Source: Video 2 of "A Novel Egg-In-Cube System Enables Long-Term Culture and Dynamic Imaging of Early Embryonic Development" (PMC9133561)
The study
The authors transfer the contents of fertilised quail eggs into a small transparent cube with oxygen-permeable PDMS walls, which serves as an artificial eggshell. The embryo stays on its own yolk, and they test the cube for culture and for several kinds of microscopy.

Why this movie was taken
It tests time-lapse imaging in the cube on an upright fluorescence stereomicroscope (1x/0.25NA objective). A Tg(hUbC:membrane-eGFP) quail embryo, in which the plasma membrane of all cells carries eGFP (green), was placed in the cube at EGK-X, the unincubated egg-laying stage, and kept in a heated box incubator on the stage. No other treatment is stated. It is a single-panel, 2D widefield view from the dorsal side; by the printed labels, anterior is at the top and posterior at the bottom. Frames are 10 min apart; the printed clock runs from 0:00 to 9:40 h. Scale bar 700 µm. Stage names and structure labels are printed on the frames.

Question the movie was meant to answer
How do the shape, size and tissue distribution of the blastoderm change during the first 10 h or so of incubation?

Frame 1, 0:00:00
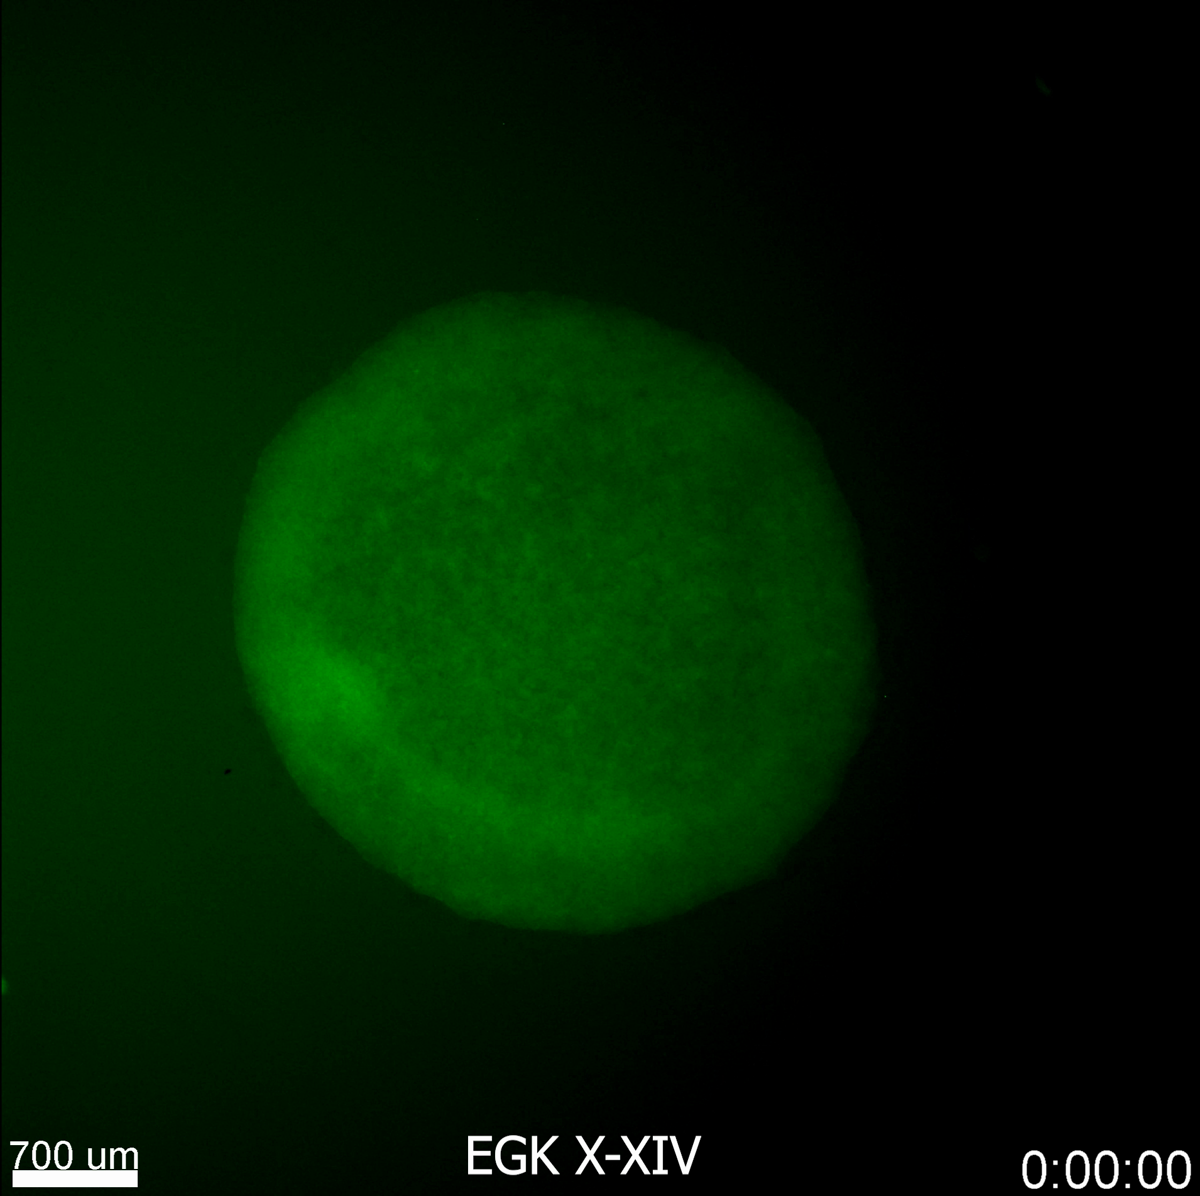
The system is a quail blastoderm, a disc of embryonic cells lying on its own yolk, held at the stage at which the egg is laid. In bird embryos at this stage, the central area pellucida is a thin epiblast over a cavity, with patches of hypoblast cells beneath it. The surrounding area opaca is thicker and sits on yolk, and its outermost cells later crawl over the vitelline membrane to spread the disc. At the posterior margin, Koller's sickle and the marginal zone provide signals such as Vg1 and Wnt that help position the primitive streak.

Every cell carries membrane eGFP, so in this widefield view a stronger signal mostly means more membrane stacked in depth: thicker or more crowded tissue, with some yolk glow and uneven illumination added. The disc is now nearly round, about 3.6 mm across, with a sharp edge. Its centre is dimmer and finely mottled, consistent with thin epiblast above scattered deeper cells. A brighter arc along the posterior inner rim, strongest in a patch toward one side, is probably the thickened sickle and marginal zone, so the disc is already asymmetric. No streak is visible. Warming in the cube will test whether the disc expands and redistributes its cells along that axis.

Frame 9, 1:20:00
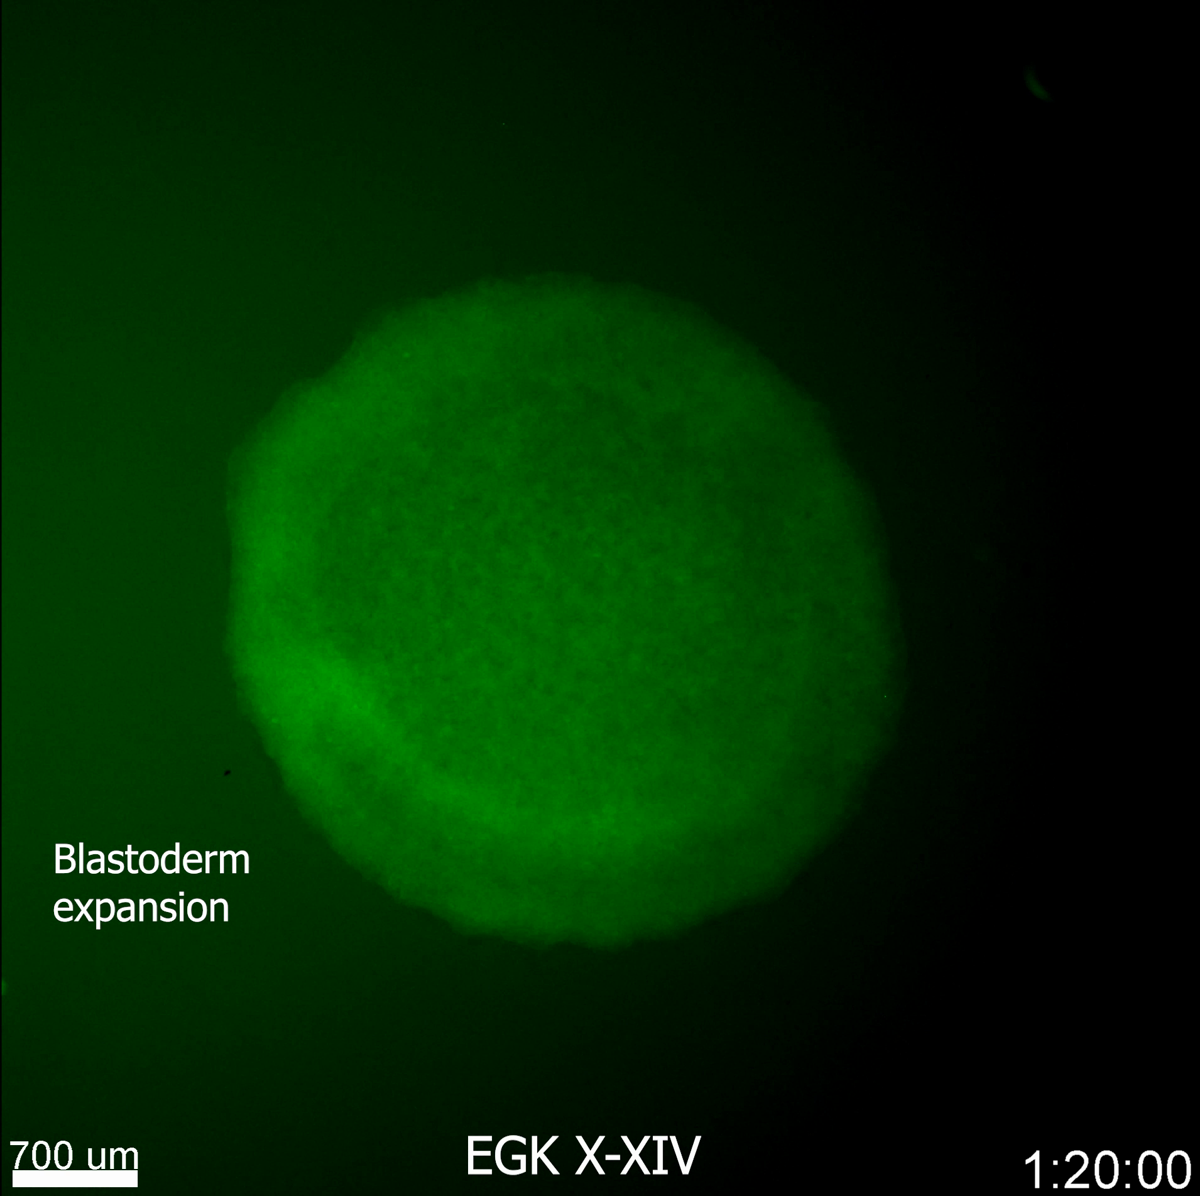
The blastoderm has begun to spread over the yolk: its diameter grows from about 3.6 to 3.8 mm, roughly a tenth more area in 80 minutes. Little changes in the first half hour, then the margin advances steadily, averaging about 1 µm/min. The slow start may reflect warming from the laid-egg pause or edge cells gaining grip. In chick, margin cells pull the sheet outward by crawling on the vitelline membrane (PMC9490332), while division and flattening supply area; this view cannot separate those contributions. The slightly more scalloped edge fits uneven crawling, but protrusions are not resolved. The side opposite the dense patch appears to advance more, but the centre of the disc shifts about 45 µm the same way, so drift explains most of the difference.

The spreading is not confined to the rim: the posterior arc and its lateral patch move outward by about 40 µm, roughly half as far as the margin, so tissue well inside the edge is being drawn out as well. The arc stands out better from the dimmer marginal tissue outside it, which may be thinning as it spreads. The background yolk also brightens, so overall signal gain is not evidence of more cells. No streak has formed: expansion precedes any obvious axial rearrangement.

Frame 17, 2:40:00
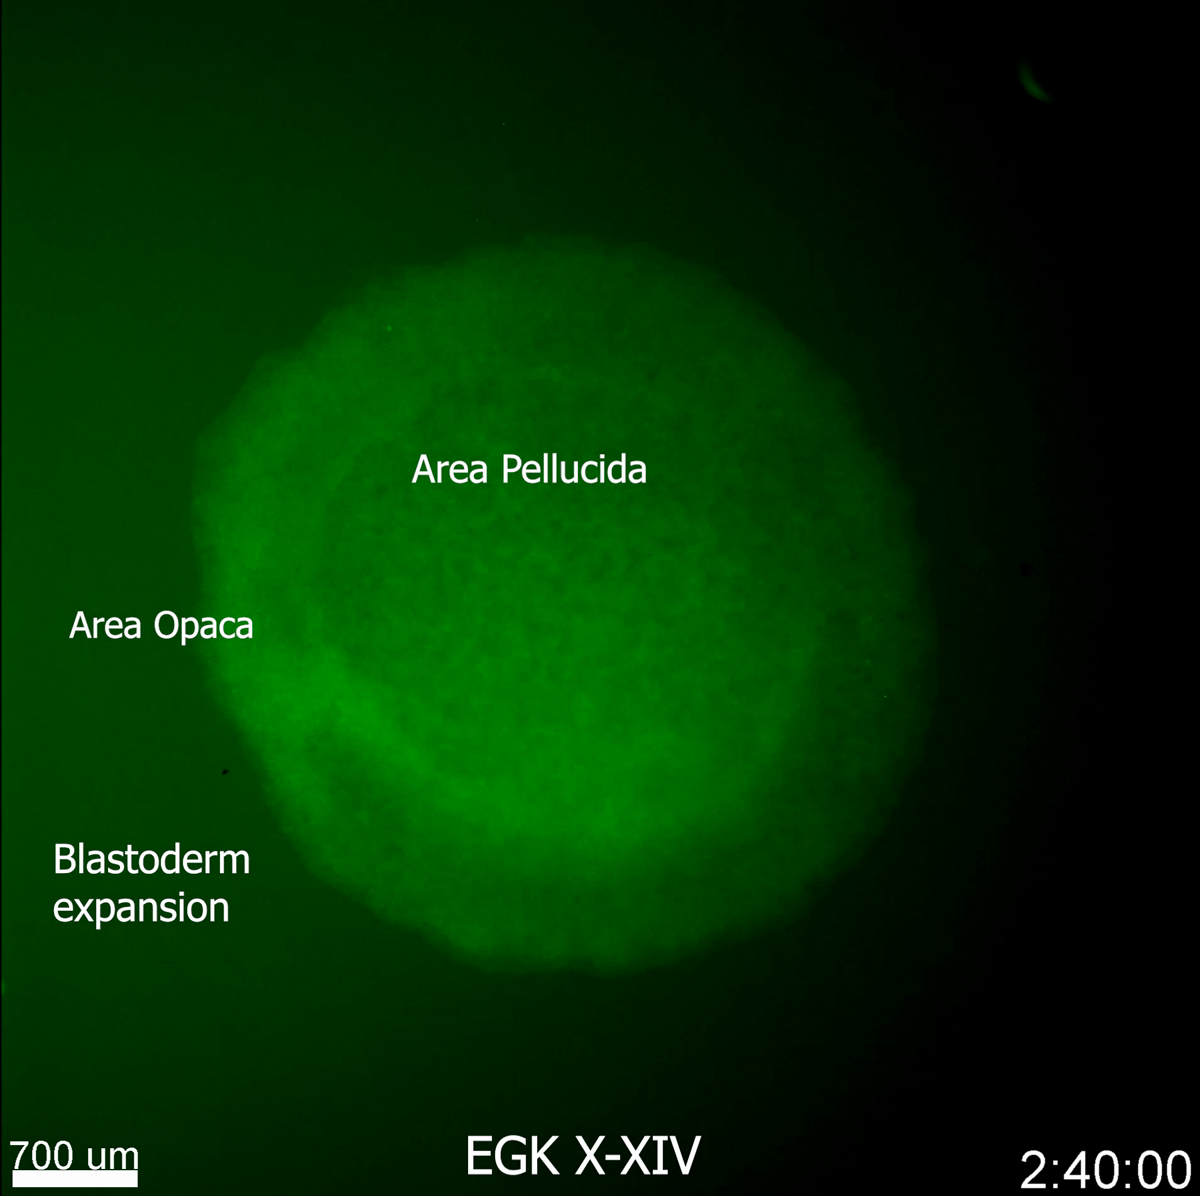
The blastoderm is spreading faster, and a second, internal movement is beginning. The disc widens from about 3.8 to 4.15 mm, a fifth more area, so its margin now advances at roughly 2.2 µm/min, about twice the earlier rate. The edge moves out on all sides, least on the posterior-lateral flank beside the dense patch. The area pellucida keeps nearly the same outline while the surrounding opaca ring widens and dims. This fits edge cells crawling outward and drawing the opaca into a thinner sheet, although cell division may also add area.

From about 1:40 to 2:00, midline tissue in the pellucida starts to creep forward, reaching about 1 µm/min, while tissue on both flanks begins to slide backward. Opposite directions within one disc cannot come from drift. This is probably the start of the "polonaise" flow that in chick precedes the streak.

The posterior arc broadens inward into a diffuse crescent whose two horns follow both sides of the pellucida, leaving the posterior pellucida brighter than the anterior part. Tissue there is probably thickening or crowding as sickle and hypoblast cells accumulate; in chick, hypoblast forms from posterior to anterior at these stages (PMC2868022). The coarser central mottling could be hypoblast clusters merging, but a small focus shift would look similar. No streak is visible.

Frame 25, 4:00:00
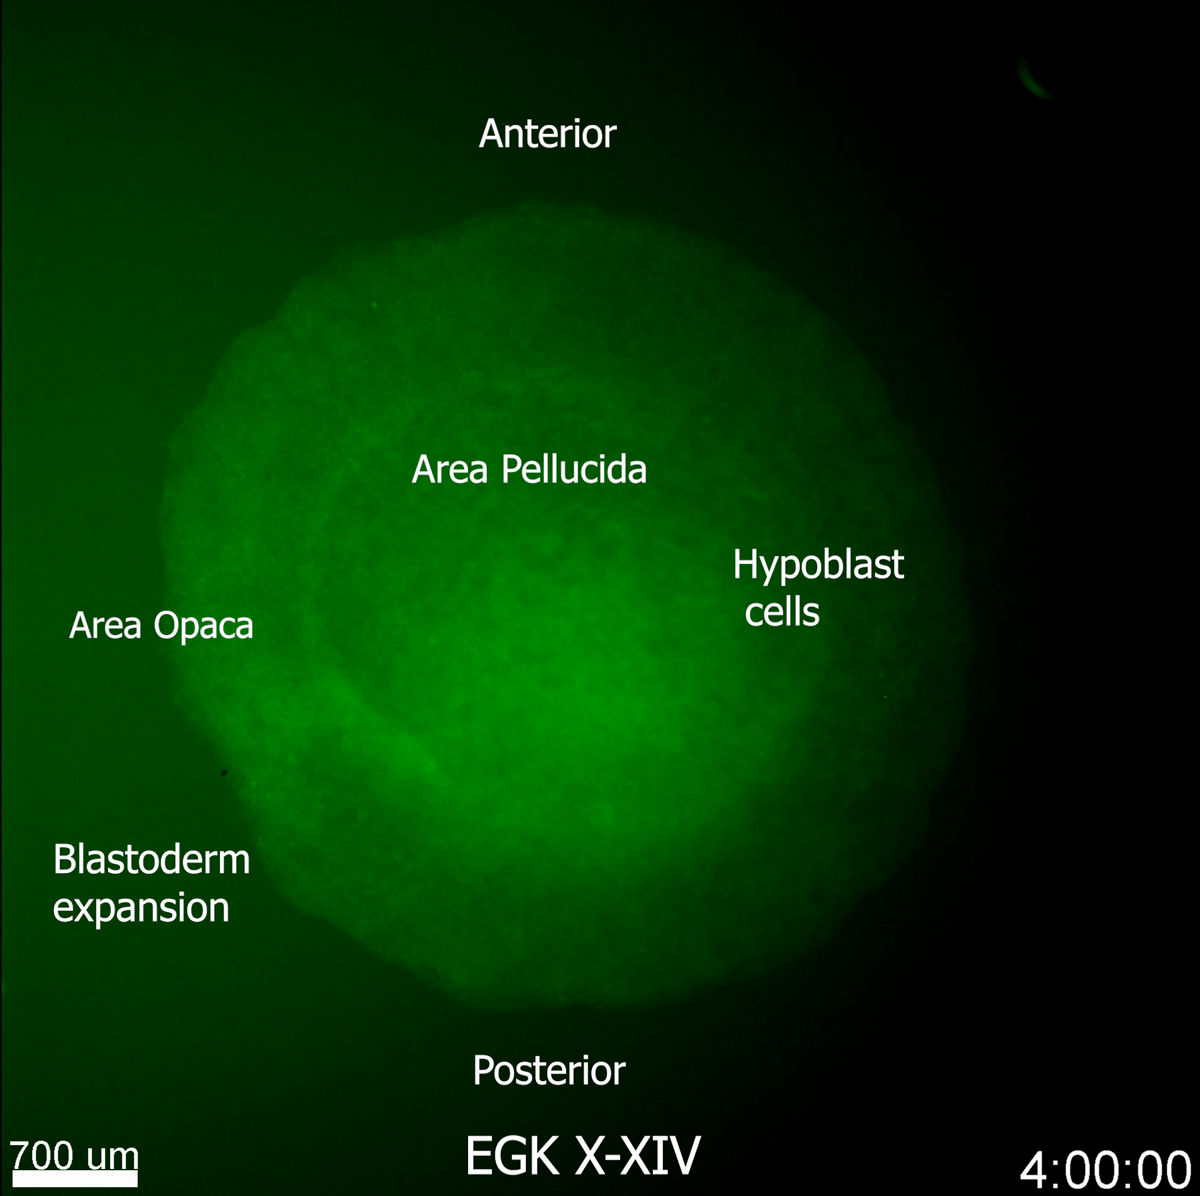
The inner disc is now in large-scale motion: midline tissue streams anteriorly while tissue on both flanks runs backward and then turns inward near the posterior rim, making two counter-rotating swirls inside the pellucida. Midline tissue moves at about 2 µm/min, up to 0.2 mm over this interval, and the flanks move at 2–3 µm/min. This matches the polonaise flow of chick embryos, where epiblast and hypoblast both take part and cells leaving the posterior midline are replaced from the sides (PMC3394114). This view cannot tell which layer is moving.

The membrane eGFP signal, earlier strongest in a crescent along the posterior rim, fills inward into a broad patch reaching toward the disc centre; the anterior pellucida stays dimmer. The signal peak shifts forward by nearly 0.4 mm, of which the flow carries a little over half. Forward-moving tissue also slows as it nears the still anterior part, so crowding may add to the patch, as may local thickening or doming. It also fits hypoblast cells, as the printed label says, joining into a layer from posterior to anterior. The patch is broad, not a midline rod, so it is not a streak.

The disc widens from about 4.15 to 4.5 mm, its margin advancing on all sides at roughly 2.4 µm/min, again mostly widening the area opaca.

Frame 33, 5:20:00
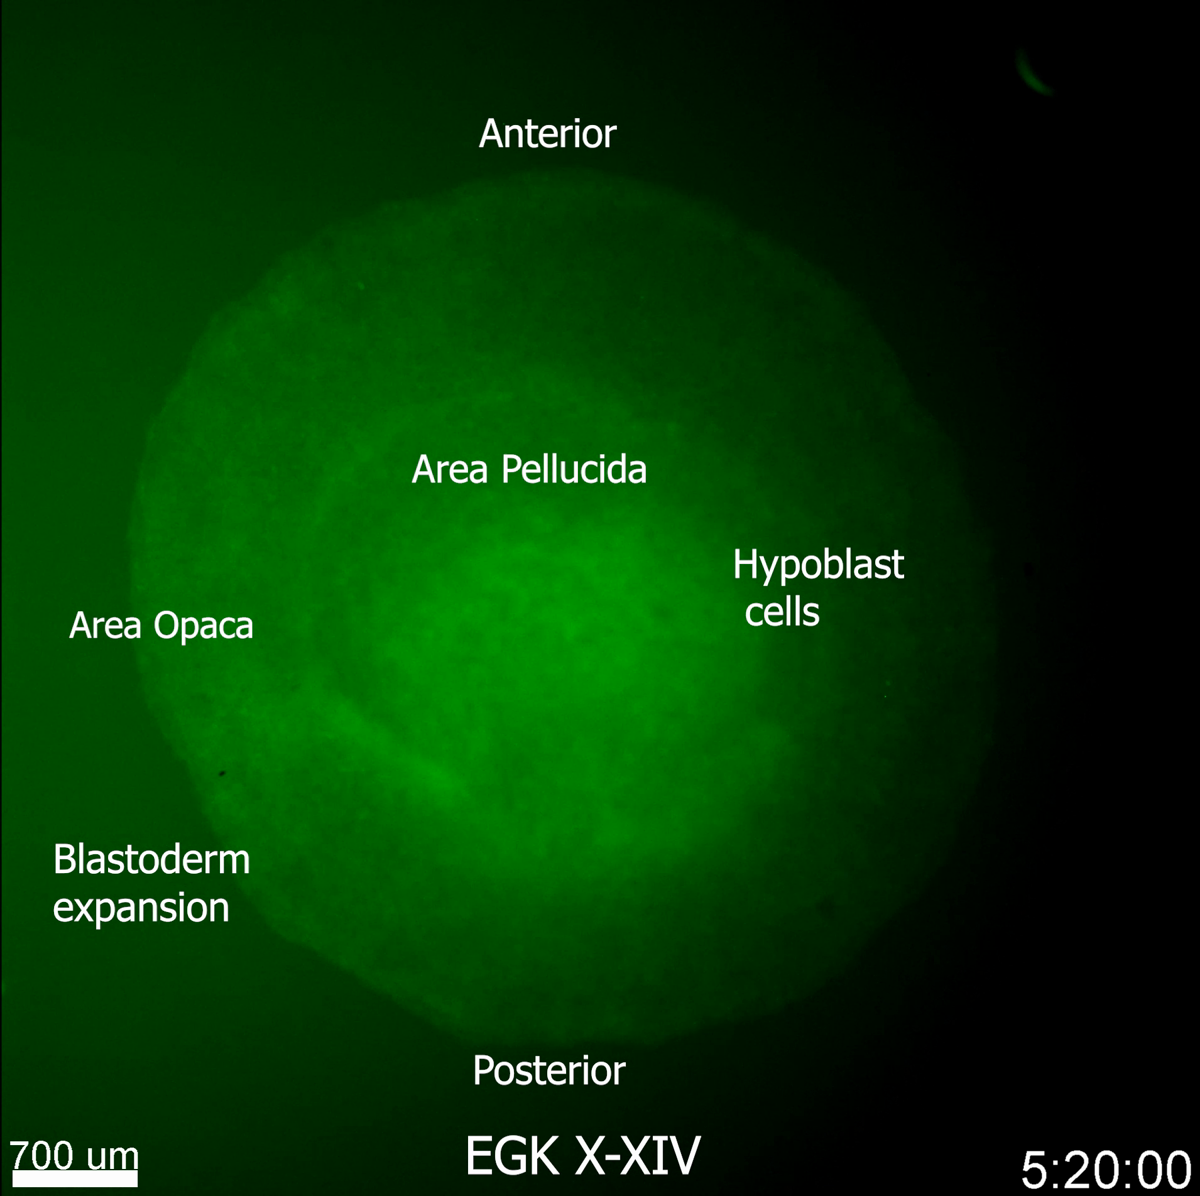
The counter-rotating flow reaches its strongest, and the deeper-looking cell mass now fills the centre of the area pellucida. Midline tissue moves forward at about 2.7 µm/min, covering up to 0.27 mm, while the lateral tissue returns backward at 2.5–3 µm/min. The strongest membrane eGFP shifts forward by about 0.5 mm, so roughly half of that shift is tissue being carried. Crowding can supply some of the rest, because the forward stream slows almost to a stop in the anterior pellucida; hypoblast joining up, thickening or doming remain possible.

The posterior crescent meanwhile moves slightly backward. Tissue is therefore parting between it and the central patch, which explains the dimmer zone opening there.

The oblique thickening on the posterior-lateral rim lengthens as its tissue travels roughly 0.2 mm toward the midline and 0.15 mm backward, and the fainter horn of the crescent on the opposite flank also moves inward, by about 0.1 mm. Outward stretch alone would not bring both flanks medially, so this is convergence toward the posterior midline. In chick, cells meeting there stack to make the streak (PMC2868022), but no distinct streak is visible yet.

The disc widens steadily from about 4.5 to 4.9 mm, still near 2.4 µm/min per side. Its margin is smoother, perhaps because edge cells now advance more evenly or under greater tension.

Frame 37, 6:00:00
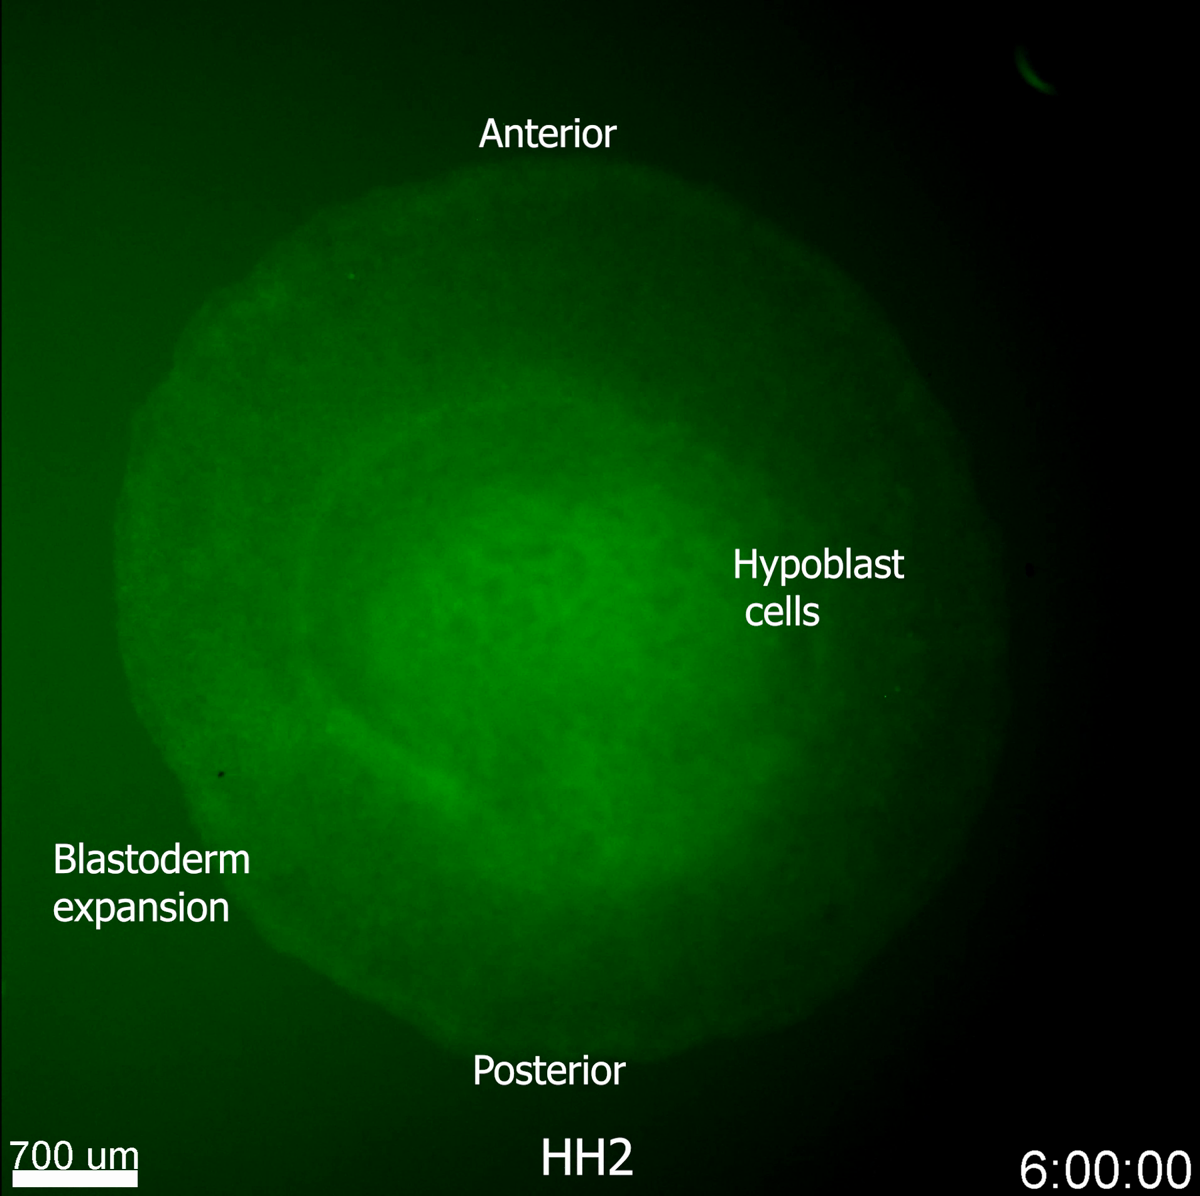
The first sign of a streak is appearing where tissue converges at the posterior midline. A faint, broad wedge rises from the middle of the posterior crescent into the dimmer zone, with darker tissue on either side. It is low in contrast and much wider than a rod, but it fits the HH2, initial-streak label that the authors now print. In chick, cells stack where the flows meet at the posterior midline and thicken into the early streak (PMC2868022); here widefield imaging adds epiblast and hypoblast membrane together, so the stacking itself is not resolved.

The counter-rotating flow continues. Midline tissue still moves forward at about 2.5 µm/min, while the oblique posterior-lateral thickening becomes slimmer and its tissue moves a further 60 µm or so inward and about as far backward. The opposite flank also converges, a little more slowly.

Small dark spots remain in the central patch and may be gaps or thin places in the hypoblast. A dim band still separates the patch from the lateral and anterior rim of the area pellucida, so the deep layer probably has not reached that border.

The disc widens from about 4.9 to 5.1 mm, roughly 2 µm/min per side, so edge-driven spreading continues at nearly the same pace.

